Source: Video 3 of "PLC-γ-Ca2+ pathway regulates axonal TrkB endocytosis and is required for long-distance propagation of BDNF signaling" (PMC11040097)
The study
The authors grow embryonic rat cortical neurons in microfluidic chambers that separate cell bodies from axons, and study how the growth factor BDNF, given to axons, signals through its receptor TrkB, and what the enzyme PLC-γ and calcium do in this.

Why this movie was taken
It is one of four calcium recordings (vehicle or the PLC-γ inhibitor U73122, each before and after BDNF). This one is the baseline recording in U73122 (5 µM), with no BDNF added yet. Axons in the axonal compartment are loaded with Fluo-4 AM, a calcium indicator that is brighter when cytosolic calcium rises. Single panel, confocal, shown mainly in blue on black; no intensity key is given. The printed clock runs from 00:00:00 to 00:00:25, read here as seconds, over 52 frames (about 0.5 s apart; the methods state 0.25 frames/s, which does not fit). The scale bar is unlabelled; the matching figure gives 10 µm.

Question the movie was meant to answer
What does the axonal calcium signal look like over time in the presence of the inhibitor, before any stimulation?

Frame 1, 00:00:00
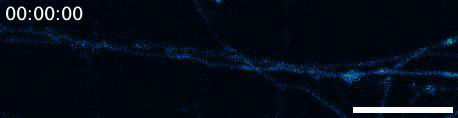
These are axons of embryonic rat cortical neurons. The microfluidic chamber bathes them separately from their cell bodies, but they are still attached, so a calcium change here could arise locally or ride on action potentials coming from the soma. An axon at rest holds cytosolic calcium near 100 nM, as known from other neurons, by pumping it out across the membrane and into the endoplasmic reticulum and mitochondria. BDNF binding to TrkB normally recruits PLC-γ, which cleaves PIP2 into diacylglycerol and IP3, and IP3 opens calcium channels on the ER. U73122 should block that cleavage, although in other cells it has also reduced calcium influx or released stored calcium (PMC1888687). With no BDNF added, this recording asks whether axons in the inhibitor are quiet or already active.

At the start, Fluo-4 is dim and grainy along a loose bundle of axons that run together, cross and branch, which fits low resting calcium. A swelling on the bundle is brighter, as are a few smaller spots on neighbouring branches. These are probably varicosities or overlapping axons; the swelling may hold organelles or simply more dye-filled cytoplasm. Because Fluo-4 is not ratiometric, brightness also follows thickness and loading, so one frame cannot show that calcium is raised there. Only change over time can.

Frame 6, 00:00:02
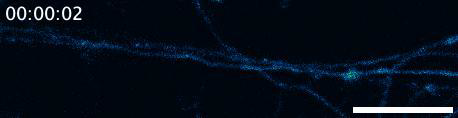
The axons show no calcium wave over these two seconds: no rise travels along the bundle, and no single axon flares along its length. In other neurons, a burst of action potentials opens voltage-gated calcium channels along the axon and brightens Fluo-4 over long stretches, with a decay slow enough to be caught at this frame spacing. Single spikes could still be lost in the grain.

Fluo-4 is not flat, however. Much of the bundle on the far side of the swelling, and the thin axons crossing and leaving it, brighten gradually by about a fifth to a third. Meanwhile a faint process standing off the bundle fades, and the bright spot far along the upper branch dims. Calcium entry would raise signal in axons already visible; it would not dim one structure as it reveals its neighbours. The whole field also creeps slightly sideways, so the axons are probably settling relative to a thin confocal slice. A small calcium rise could hide beneath that shift. The swelling stays the brightest site on the bundle and only flickers. The paper's vehicle recording is also quiet before BDNF, so the lack of waves here cannot be credited to U73122.

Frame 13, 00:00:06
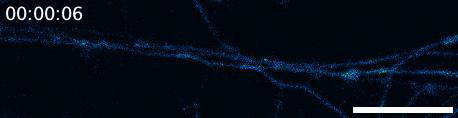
The axons still send no calcium wave over the next four seconds, but the slow brightening begun at the start continues and then levels off. By 6 s the bundle away from the swelling and the thin axon leaving it are roughly 40% brighter than at the start, and strands that were blurred together can be followed separately. The faint process off the bundle has vanished, and a small star-shaped patch beside the upper branch, the spot farther along that branch and the swelling itself have all begun to fade. Opposite changes in neighbouring axons fit a slow focus or tilt change better than calcium entering everywhere, although Fluo-4 alone cannot exclude a modest rise in the axons that brightened.

A small site on the bundle, about 27 µm from the swelling, sharpens from about 2 s and stays bright, so it is more than flicker. Local calcium release or entry could do this, but two other small sites on the bundle brighten with it, so it probably came into the focal slice with its axon. IP3-receptor puffs in other cells last about 25 to 30 ms (PMC9996433), far shorter than one frame interval here, so most would be missed and quiet axons do not show that IP3 signalling is blocked.

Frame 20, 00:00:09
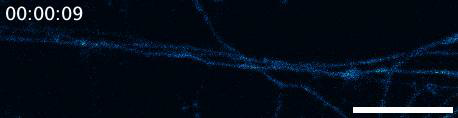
The axons hold nearly steady to 9 seconds: the bundle's early brightening has levelled off, and no Fluo-4 rise travels along any branch. Only the axon that carries the swelling, and the swelling itself, sit slightly lower than before, together about 10 to 15% below their first-second level. Calcium extrusion could lower both, but the upper-branch spot and the star-shaped patch have faded over the same seconds on other processes, so a slow shift of that part of the field out of the focal slice is likelier. Entry and extrusion therefore still appear balanced.

The small site far from the swelling stays visible throughout these three seconds. It peaks for a single frame near 9 seconds and falls back in the next, without spreading to neighbouring axon, so this peak is not clearly more than flicker. Its persistence favours a standing feature, such as a varicosity or a dye-loaded organelle. Fast axonal cargo, which in other neurons moves at about 1 µm/s, would have travelled roughly 3 µm by now, but this spot stays put. A parked mitochondrion is one possibility, but no organelle marker tests it. A small, steady calcium elevation at the site also remains possible.

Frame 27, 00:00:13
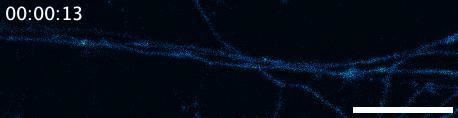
The axons remain at rest through 13 seconds. Fluo-4 flickers at the swelling and in the axon beside it, but no rise spreads from either, and the bundle as a whole does not drift brighter. U73122 is known to release stored calcium or slow calcium pumping in some other cells, and no progressive leak of that kind appears here. A shift completed before the recording began would be invisible.

The small site far from the swelling stays lit in the same place for these four seconds, well beyond the usual lifetime of a single IP3-receptor puff in other cells. This further favours a standing feature over a discrete release event. A very faint process seems to meet the bundle just there, so the site may be a branch point. In other neurons, mitochondria often park at branch points, and extra cytoplasm or organelle-trapped dye could also brighten it; a steady local calcium elevation is still not excluded.

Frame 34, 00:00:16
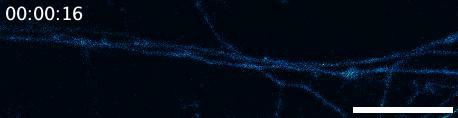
The axons are still at rest at 16 seconds: Fluo-4 rises along no branch, and the swelling flickers as before without affecting its neighbours. With entry and extrusion holding steady this long, a slow calcium build-up in U73122 looks less likely, at least over seconds.

The small site far from the swelling keeps its place and stays brightest locally until about 16 seconds, when its peak softens in a single frame. That drop is no larger than earlier flicker, so it does not show calcium being cleared. The faint process meeting the bundle there comes and goes in the grain but returns in the same position, which supports a branch point, or a thin axon crossing.

A dimmer patch about 3 µm beyond it, away from the swelling, stands out again from about 15 seconds. It neither moves nor spreads, and it was just as bright near 3 and 6 seconds, so it is probably another varicosity near the detection limit and not a new calcium rise. A similar dim patch lies about 2 µm on the other side of the bright site, so small swellings may be strung along this stretch of axon.

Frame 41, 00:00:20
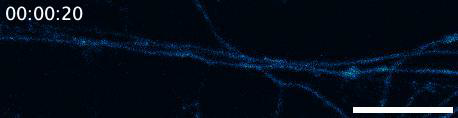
The axons keep their calcium near rest through 20 seconds, with no Fluo-4 rise travelling along any branch. The small site far from the swelling regains its peak at about 17 seconds, peaks again near 19, then softens by 20. Its earlier dimming was therefore not lasting clearance. Weak repeated release or entry at one spot could produce such peaks, but they are only a few pixels wide, appear within a frame and never spread, so flicker on a standing varicosity or dye-rich organelle remains simpler.

About 3 µm from the swelling, on the same axon, a second spot sharpens near 18 and 20 seconds. It has been there since the first frame, and its overall brightness hardly changes, so this is flicker on another standing feature. A thin process crosses the axon just beyond it. The swelling has stopped fading and may be slightly brighter than it was near 12 seconds, but the change is close to its frame-to-frame flicker, and no wave links it to the spot. Even if real, such small signals would not reveal whether IP3 is their source.

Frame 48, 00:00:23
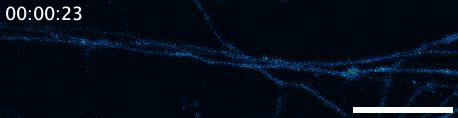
The axons still show no travelling calcium signal at 23 seconds, but the swelling and several axons on its side of the field are creeping brighter while the far stretch of the bundle stays level. The swelling is now about a tenth above its low near 12 seconds. Slow calcium entry in this region is possible, but separate axons share the small gain, and the same region dimmed during the early focus shift, so a partial return toward the focal slice is likelier.

The small site far from the swelling peaks near 22 seconds, loses its sharp centre about a second later, and partly regains it by the next frame. Changes this brief and confined do not stand above its flicker. The spot about 3 µm from the swelling stays visible throughout, even just after 20 seconds when the swelling briefly dims, so the two sites do not share one calcium signal frame by frame. A standing varicosity fits it best. The axons therefore offer a baseline for BDNF that is free of waves but not perfectly flat. This quiet does not test whether U73122 blocks PLC-γ, since little IP3 may be made without stimulation.

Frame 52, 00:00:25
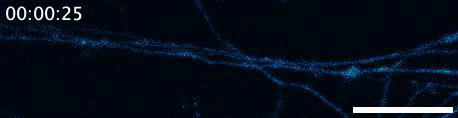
The axons end without any travelling calcium signal: over these last two seconds Fluo-4 runs along no branch and nothing spreads from the swelling. The swelling continues its slow gain and finishes about 15% above its mid-recording low, almost back at its starting level; the axon carrying it gains similarly. A weak calcium rise confined to that axon would be interesting, but other axons nearby have gained about 10% too, so a drifting focal slice remains the simpler cause. The small site far from the swelling sharpens briefly near 25 seconds, within its usual flicker.

Near the spot 3 µm from the swelling, the thin process can be followed past the axon to the upper branch, as it could in earlier frames, so it probably crosses there and joins or runs along that branch. The spot lies slightly to the swelling side of this crossing, so overlap alone may not explain it and a varicosity is more likely.

Entry and extrusion therefore seem balanced throughout, within the limits set by focus. If the methods' slower frame rate is right, this quiet lasted over three minutes, but more brief transients could have been missed. PLC-γ block remains untested here.

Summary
An axon keeps resting calcium low by balancing entry against pumping out of the cell and into the ER and mitochondria. When active, TrkB can recruit PLC-γ, whose product IP3 releases ER calcium. Here axons still joined to their cell bodies, but bathed separately, sit in U73122 without BDNF. From 0 to 25 s no Fluo-4 wave or transient ran along any axon. Over the first 6 s, much of the bundle and several thin axons brightened by roughly 40%, while a faint process off the bundle vanished and the swelling, a spot on the upper branch and a star-shaped patch began to fade. These opposite changes, with a slight sideways creep of the field, point to a shifting focal slice more than to calcium entry. The bundle then held level. The swelling reached a low near 10 to 14 s and recovered by about 15% by the end, as axons near it gained about 10%. A site about 27 µm from the swelling sharpened from 2 s, stayed in place and flickered without spreading; a spot 3 µm from the swelling was present throughout. Both are probably varicosities, parked organelles or overlaps. Entry and removal seem balanced, although Fluo-4 gives no absolute calcium level.

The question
In U73122 before stimulation, the axonal calcium signal is low, with local flicker and no propagating rise. It is not perfectly flat, but the slow changes probably reflect focus. The movie answers the question partly: a modest uniform rise in the first seconds, or transients shorter than a frame, could be hidden, and timing is uncertain (25 s by the clock, over three minutes by the stated frame rate). The paper's vehicle baseline is also quiet, so the quiet is not evidence of inhibition. In its BDNF recording in vehicle, one axon brightens about threefold along its length within about 3 s of the clock, a response that would be obvious here. The BDNF recording in U73122, of this same field, shows no such rise. That contrast fits PLC-γ block, but with one field per condition and known side effects of 5 µM U73122 in neocortical neurons (PMC10228687) it does not prove it.

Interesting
1. The swelling stays the brightest site on the bundle, dims by about 15% over the first half and largely recovers. It could be an organelle-rich varicosity, a thicker stretch of axon, or a site of higher resting calcium. I am confident that it persists, but not why; its slow dip is probably focus. A ratiometric indicator, or a volume dye with mitochondrial and ER markers, would separate these.

2. The site 27 µm away lies beside a faint process. In cortical axons, mitochondrial position and dwell time have been studied at branch origins (PMC10958033), so a parked mitochondrion at a branch is possible; a simple crossing is equally possible. Its repeated peaks are likelier flicker than release. Faster imaging with IP3-receptor block, or with external calcium removed, would test it.

3. The early brightening of the bundle coincides with fading of the star-shaped patch and of the spot far along the upper branch. Focus drift explains both directions at once; calcium entry into some axons with clearance from others is possible but less likely. Z-stacks with a calcium-insensitive dye would tell.

